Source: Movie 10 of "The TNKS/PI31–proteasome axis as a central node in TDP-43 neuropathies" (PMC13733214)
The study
The authors use cell lines, cultured mouse neurons and mice carrying an ALS-linked TDP-43 mutation (A315T) to study proteasome activity and proteasome movement along axons, and what the enzyme tankyrase (TNKS) and the adaptor protein PI31 do in them.

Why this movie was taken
It is one of four movies of the wild-type plus TNKS-inhibitor condition; other sets show wild-type neurons with DMSO and mutant neurons with DMSO or inhibitor. Primary motor neuron culture from E12.5 spinal cord of non-transgenic mice, given 2 µM XAV939 (TNKS inhibitor) for 15 h, then 1 µM MV151 for 1 h; live spinning-disc imaging at DIV6. Red: MV151, a fluorescent probe that binds active 20S proteasomes. The thin blue-violet lines are probably particle tracks drawn in Imaris (not explained for this movie). Single panel. Printed clock 0:00 to 3:00, probably min:s; the methods give 0.5 s per frame for tracking. Scale bar 10 µm.

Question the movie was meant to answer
With TNKS inhibited, do labelled proteasomes move along the axons of a wild-type neuron, and if so which way, how fast and how far?

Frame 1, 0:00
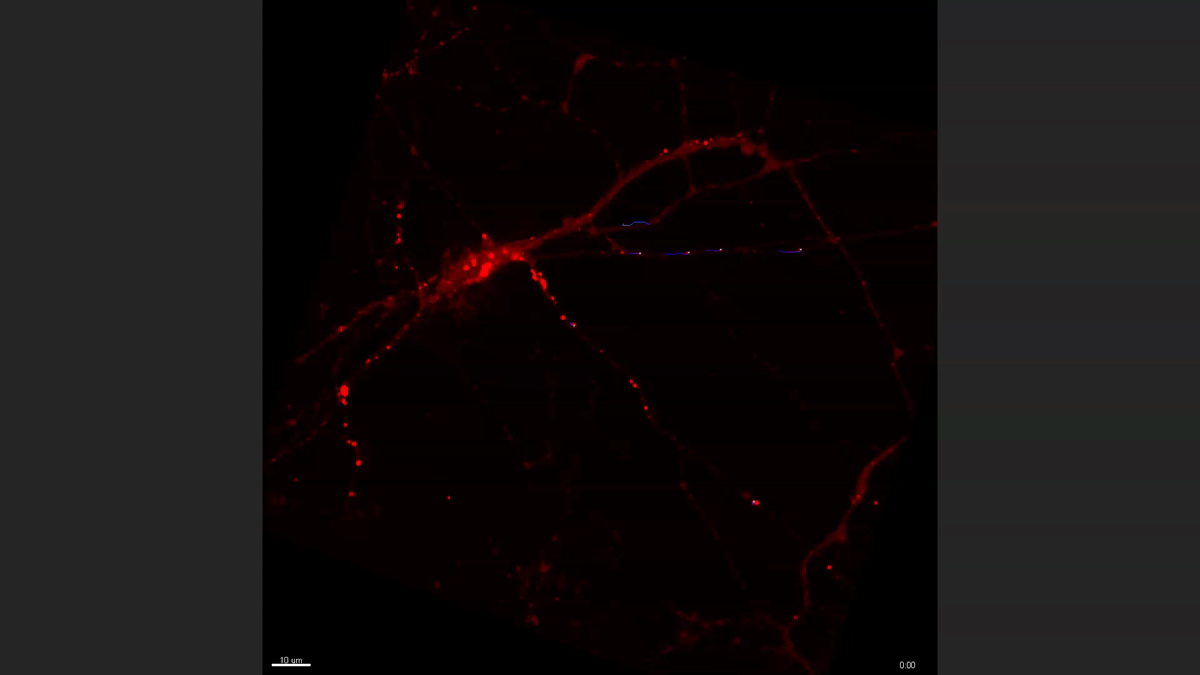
A cultured motor neuron must supply long neurites with proteasomes, which degrade ubiquitinated proteins, and the movie asks whether these machines still travel when tankyrase is inhibited. MV151 binds covalently to the catalytic subunits of the 20S core, so it reports active proteasomes, and a bright punctum is probably a cluster or a proteasome-carrying vesicle rather than one particle. In other work, PI31 couples proteasomes to dynein light chain and supports their axonal movement, while tankyrase ADP-ribosylates PI31 and shifts its binding toward 26S assembly. XAV939 could therefore alter transport, assembly or both.

At the start, labelled proteasomes crowd what appears to be the cell body, and diffuse signal fills the thick process leaving it, suggesting a soluble pool alongside the clusters. Thinner neurites carry discrete puncta, some strung like beads, so active proteasomes already lie tens of micrometres from the soma. Without an axon marker, I cannot tell axons from dendrites, or exclude neighbouring cells' neurites.

One still frame cannot show motion. However, the probable tracks, a few micrometres long, follow thin neurites, and on the nearly straight one the marked puncta sit at their soma-far ends. If these lines show full paths, those puncta will move toward the soma.

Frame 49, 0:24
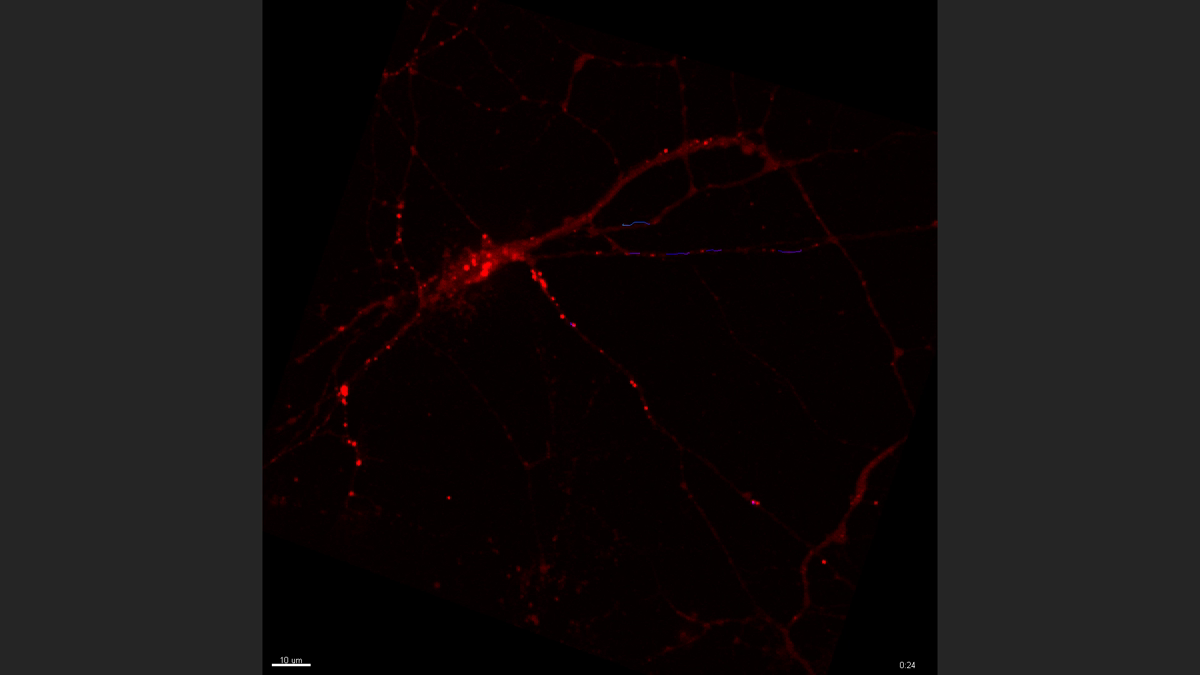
Active proteasome clusters are now travelling toward the soma along the nearly straight neurite, which bears out the direction suggested by the tracks. The three marked puncta nearest the soma shift about 3, 9 and 5 µm by 0:24, a fourth farther out shifts about 7 µm, and an unmarked cluster ahead of them all shifts nearly as far, giving net speeds of roughly 0.1 to 0.4 µm/s. The middle of the first three creeps at first, then runs at about 0.5 µm/s from around 0:11 and has not yet stopped. They leave the soma-near ends of their drawn lines behind, so the lines show only the first 18 s or so. Shared direction over micrometres, at different paces and without return, fits motor-driven transport better than diffusion. If this neurite is an axon, its plus-end-out microtubules make dynein the likely motor, and slow phases may reflect pauses or opposing kinesins.

Clusters elsewhere mostly stay put, including the soma's and most beads on the neurite descending from it, where the marked punctum barely shifts. These may be tethered or stalled. Tankyrase inhibition therefore does not abolish movement toward the soma, but this movie alone cannot show whether it increases it.

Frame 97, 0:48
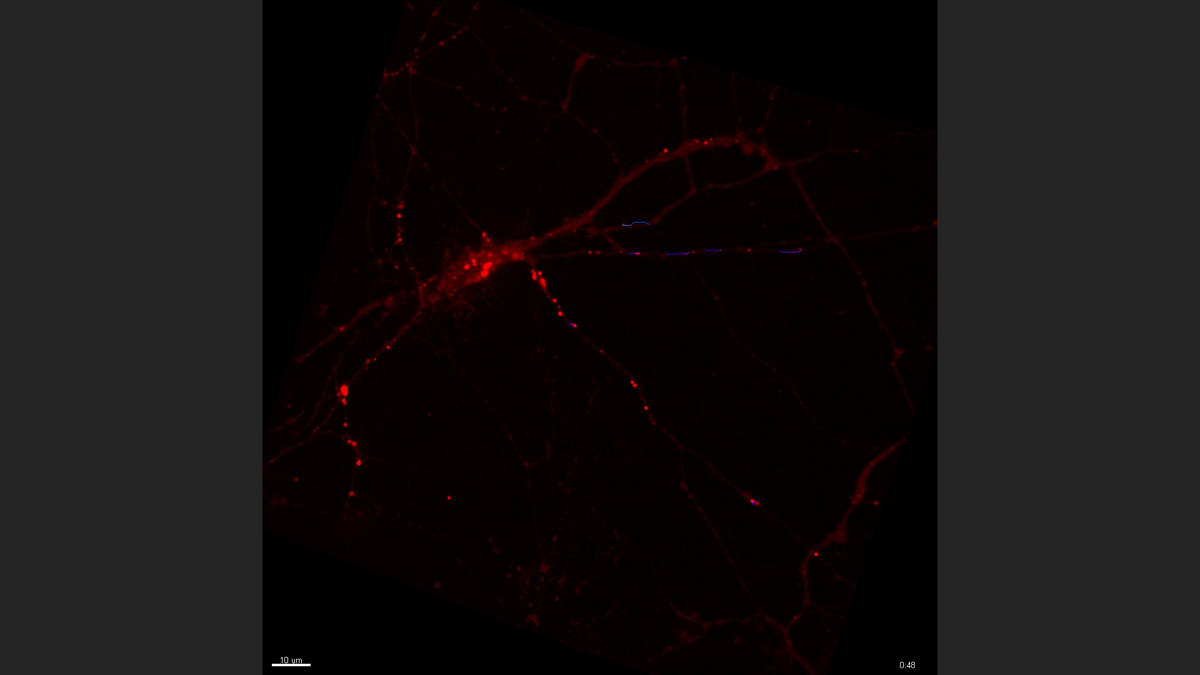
Active proteasome clusters alternate between waiting and runs, and the runs now appear on other neurites. On the thin branch above the straight neurite, the tracked punctum travels toward the soma from about 0:26 to 0:38, covering roughly 7 µm at 0.5 to 0.6 µm/s. It rests only a few seconds at the soma-near end of its track, then covers about 5 µm more by 0:48. That pace fits microtubule motors, probably dynein if this is an axon. Inward traffic on the straight neurite has not stopped: two tracked clusters each gain 6 to 7 µm, and another arrives from farther out at about 0:19 to 0:31, while one in between rests. Far from this soma, a cluster on a thin neurite that runs up to a thick one waits, then steps about 3 µm between 0:36 and 0:41 and stops at the crossing; without knowing its parent cell, I cannot call its direction.

The beads I described as staying put are not all immobile. On the neurite descending from the soma, two neighbours converge by about 1 µm each, one inward and one outward, while the tracked bead barely moves. Such small opposing shifts could reflect opposing motors or tethered diffusion. Most soma clusters hold position, so the travelling clusters are concentrated on the thin neurites.

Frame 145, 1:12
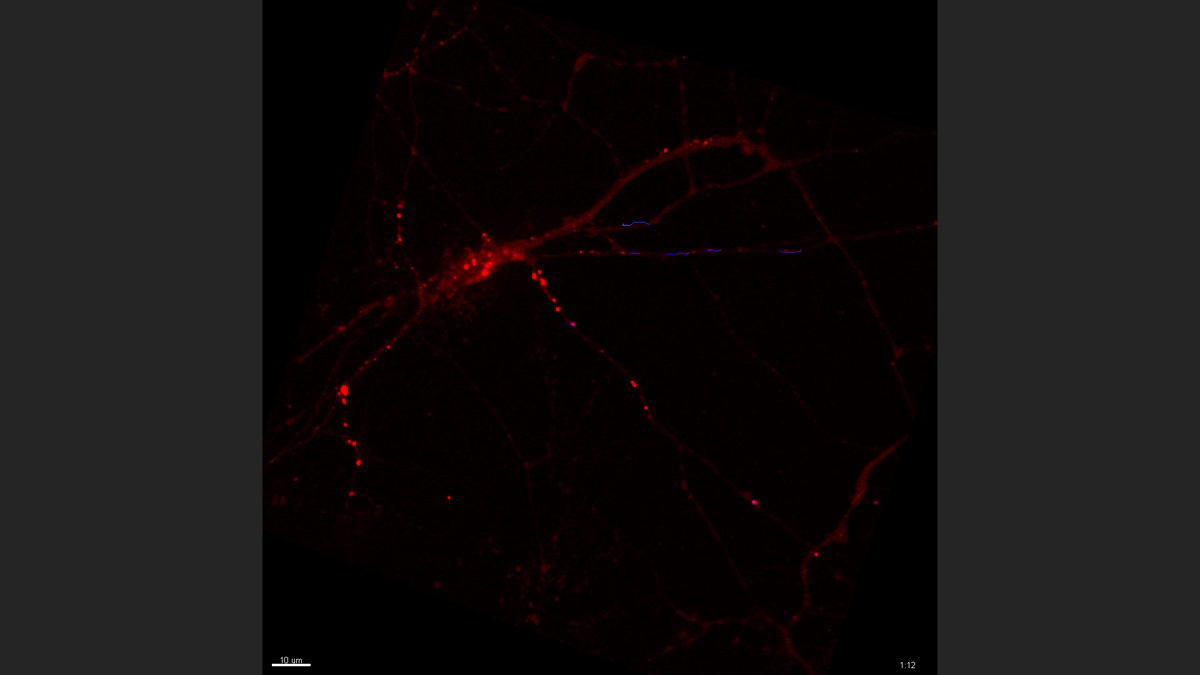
Transport along the straight neurite continues toward the soma, but each cluster keeps its own pace. A small pair of active proteasome clusters near its base creeps about 2 µm inward. Behind them, the cluster that ran fastest in the first half minute has caught up with the place where the innermost marked punctum began. It rests there until about 1:00, then moves roughly 4 µm inward. Farther out, a tracked cluster covers about 10 µm at 0.4 µm/s, while its neighbour ahead does not move at all. A cluster can therefore pause for tens of seconds and restart in the same direction, which suggests that it keeps or regains its inward motor, probably dynein if this is an axon. On the branch above, the cluster that ran inward reaches the branch point near the thick process by about 1:01.

On the descending neurite, one bead creeps about 1 µm inward at only about 0.05 µm/s, while its proximal neighbour scarcely moves and the tracked bead shifts under 0.5 µm. Such slow drift could mean a motor pulling a tethered load, or local crowding; it is not a run. The soma's clusters remain largely in place.

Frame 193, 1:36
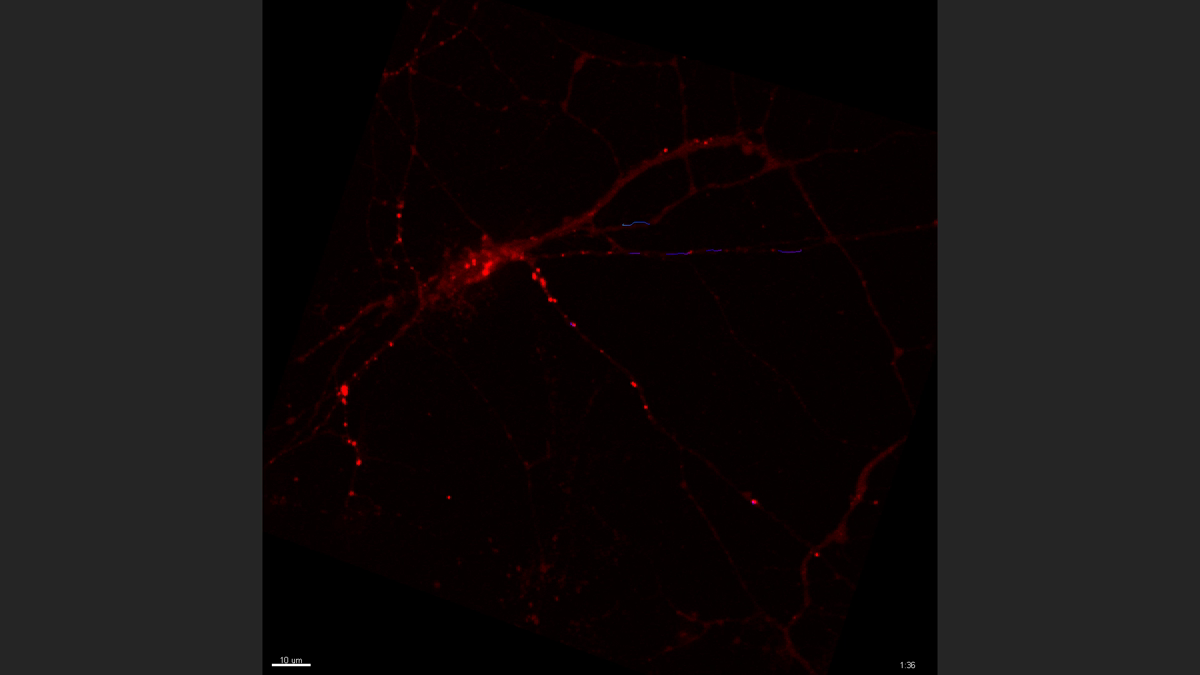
Active proteasome clusters are still switching between rest and inward runs, and neighbours do so independently. Near the base of the straight neurite, the leading cluster moves about 4 to 5 µm closer to the soma. It rests until about 1:18, then advances steadily at 0.2 to 0.3 µm/s, while the cluster behind it lags and their gap widens. Farther out, a travelling cluster catches up with one that has rested since about 0:32, and the two coincide as one brighter spot at about 1:30. Separate motor engagement explains this better than whole-neurite drift; the motor is probably dynein if this is an axon.

On the descending neurite, the bead that had been creeping inward moves about 2 µm between 1:18 and 1:24 and meets its proximal neighbour. The two then lie side by side, so they have not clearly fused. As it leaves, a fainter cluster parts from the same spot in the opposite direction, moves about 3 µm away from the soma by 1:21, and waits just inward of the tracked bead. Two clusters leaving one place in opposite directions suggests that both plus-end and minus-end motors act on this neurite, or that one shared cargo split. The inward burst makes permanent tethering of that bead unlikely. The tracked bead and most soma clusters still hold their places.

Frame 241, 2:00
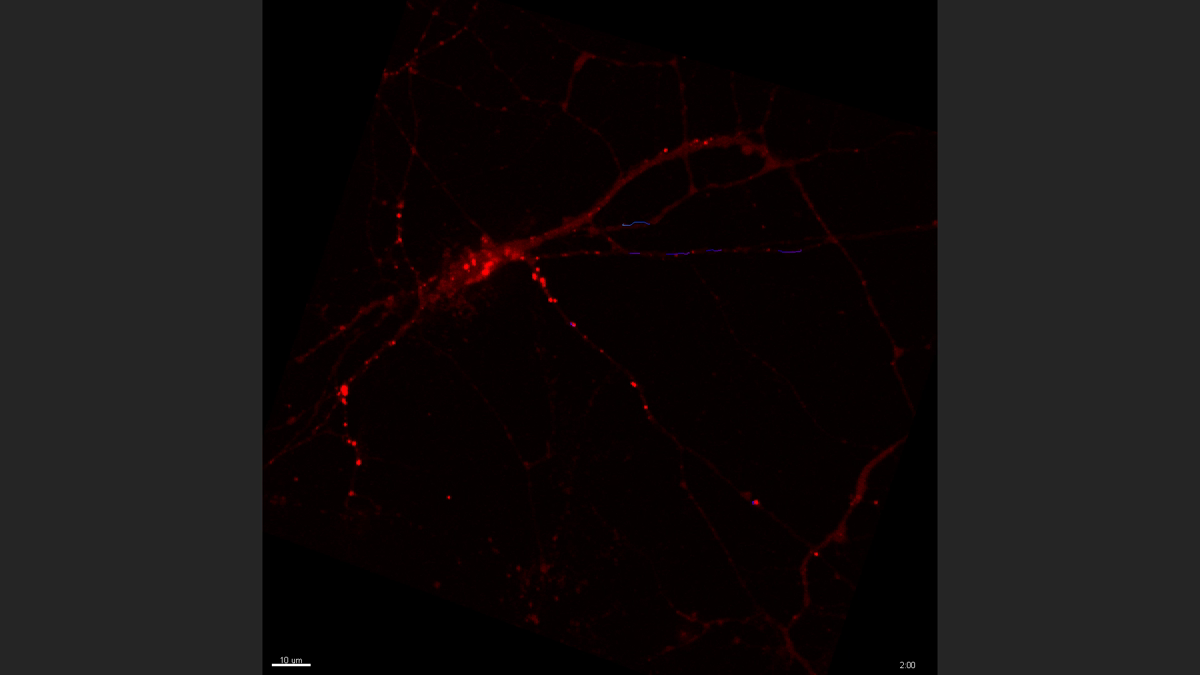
Active proteasome clusters on the straight neurite are now closing on the cell body, while one on the descending neurite runs the other way. The leading cluster on the straight neurite moves about 6 to 7 µm inward, reaching the neurite's base beside the soma. It covers roughly the first third by 1:48 and the rest by 2:00, averaging near 0.3 µm/s. The one behind it advances about 5 µm and their gap widens further. Farther out, the brighter spot formed when two clusters met separates again: one moves 3 to 4 µm inward and the other stays. Sustained inward travel at different rates again favours separately engaged motors, probably dynein if this is an axon. Entry into the soma is not yet visible.

On the descending neurite, the fainter cluster waiting just inward of the tracked bead leaves at about 1:40, merges briefly with that bead, and by 1:52 lies about 4 µm beyond it, a run of 7 to 8 µm away from the soma at roughly 0.6 µm/s. I cannot exclude an exchange with the tracked bead as they overlapped. That pace fits a plus-end motor, probably kinesin if this is an axon, so transport here is not only inward. On a neurite leaving the soma's opposite end, another cluster creeps outward at about 0.1 µm/s. The two beads that met by 1:24 stay side by side, so the one that burst inward has stalled again.

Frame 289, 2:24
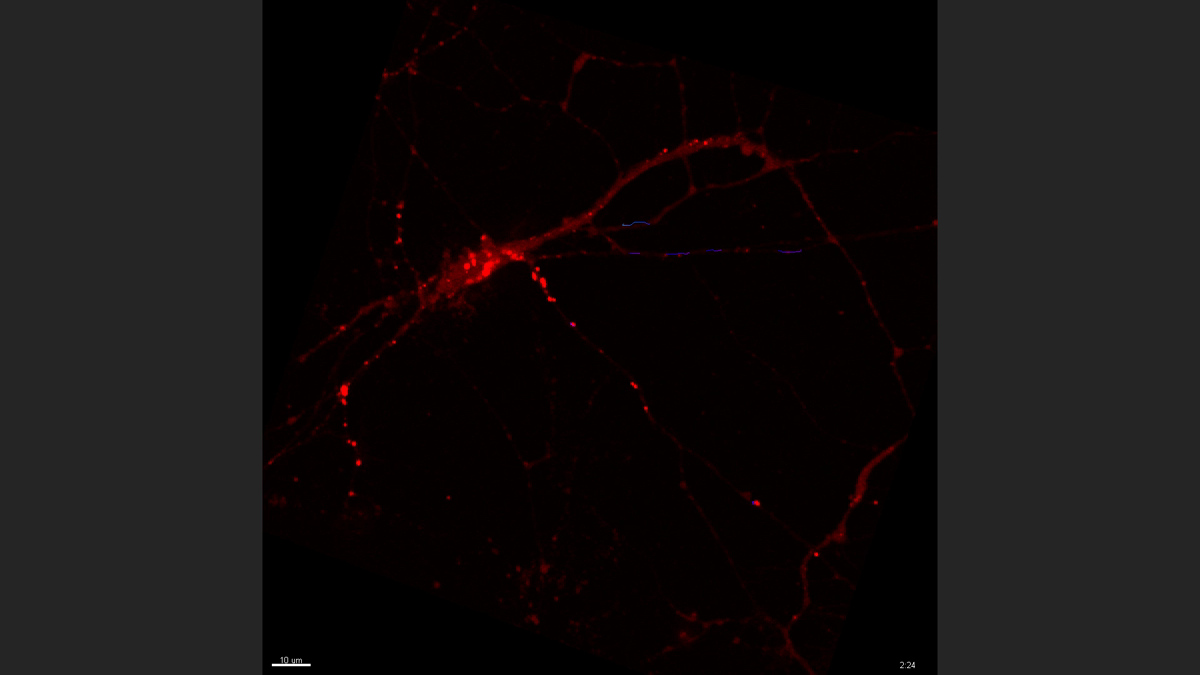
The leading active proteasome cluster now reaches the cell body, completing its inward journey. It lay at the base of the straight neurite at 2:00, touches the soma's edge by about 2:06, and by 2:12 has joined the puncta there. I can follow it stepwise up to that contact, so delivery to the soma is the best reading; whether degradation, reassembly or turnover follows is not visible.

The clusters behind it keep coming. The next moves about 4 to 5 µm inward by 2:16 and then rests in the proximal neurite. The third covers about 10 µm, most of it between 2:02 and 2:16 at 0.5 µm/s and briefly near 0.7, and stops some 3 µm behind the second. Two clusters halting near the same place suggests a slow zone before the soma, or chance.

On the descending neurite, the cluster that ran outward turns back at about 2:02 and returns some 4 µm to the tracked bead within about 5 s, so the same cargo can probably engage motors of both directions. The tracked bead then shifts about 0.5 µm inward and back between 2:12 and 2:18. The paired beads remain together; their stall has lasted about a minute, which favours local anchoring or lost motor engagement over a brief pause.

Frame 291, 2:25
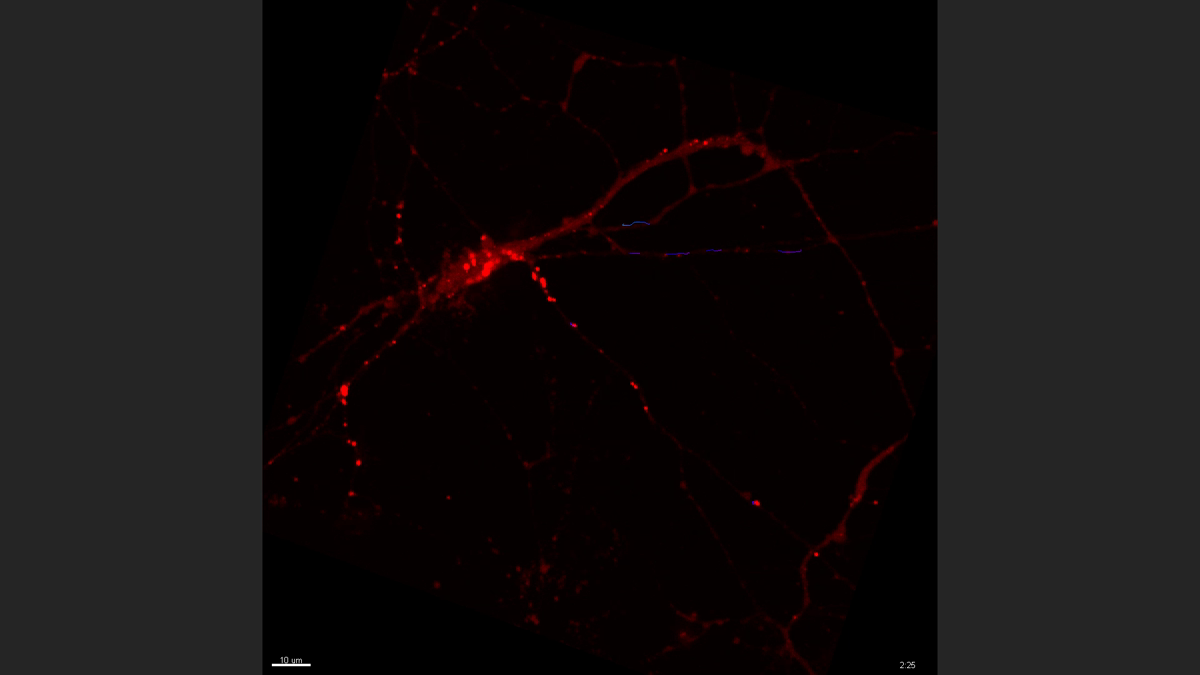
No active proteasome cluster makes a lasting move in this second. The tracked cluster on the descending neurite looks slightly closer to the soma at 2:24 and about 0.4 µm farther out at 2:25, but that outer position is the one it already held just before 2:24. The change is therefore a flicker lasting a single image, close to the limit of what can be resolved, and it does not show a motor step. The beads around it, including the stalled pair, do not move, so the neurite itself is not sliding.

Elsewhere, the clusters resting in the proximal straight neurite and most soma puncta hold their places. One second is too short to test whether inward travel has paused, since runs here are separated by rests of many seconds.

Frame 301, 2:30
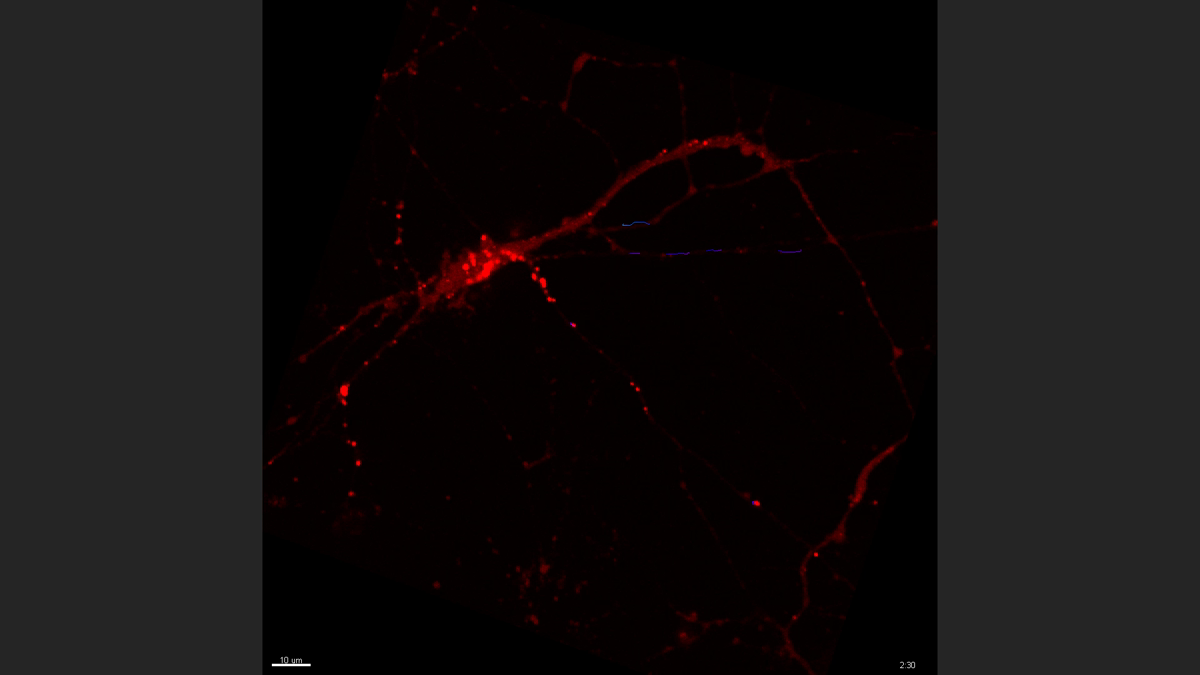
Active proteasome clusters near the soma are waiting in this interval, but inward movement continues farther out on the straight neurite. There a trailing cluster closes about 2 µm on one ahead of it, and another beyond gains 1 to 2 µm, near 0.3 µm/s. The two clusters in the proximal neurite stay where they stopped, though they grow faint. Rest near the soma and motion farther out in the same neurite again point to separately engaged motors.

On the descending neurite, two close-set clusters beyond the tracked bead nearest the soma draw apart by about 1 µm, mainly because the outer one shifts away from the cell body. Their separation suggests two distinct clusters rather than one fused body, but the step is too small to distinguish a brief outward pull, perhaps by kinesin, from slack in a tether. The tracked bead keeps its position.

Within the soma, a few clusters shift slightly against their neighbours while most hold still, consistent with local jostling or changes in focus.

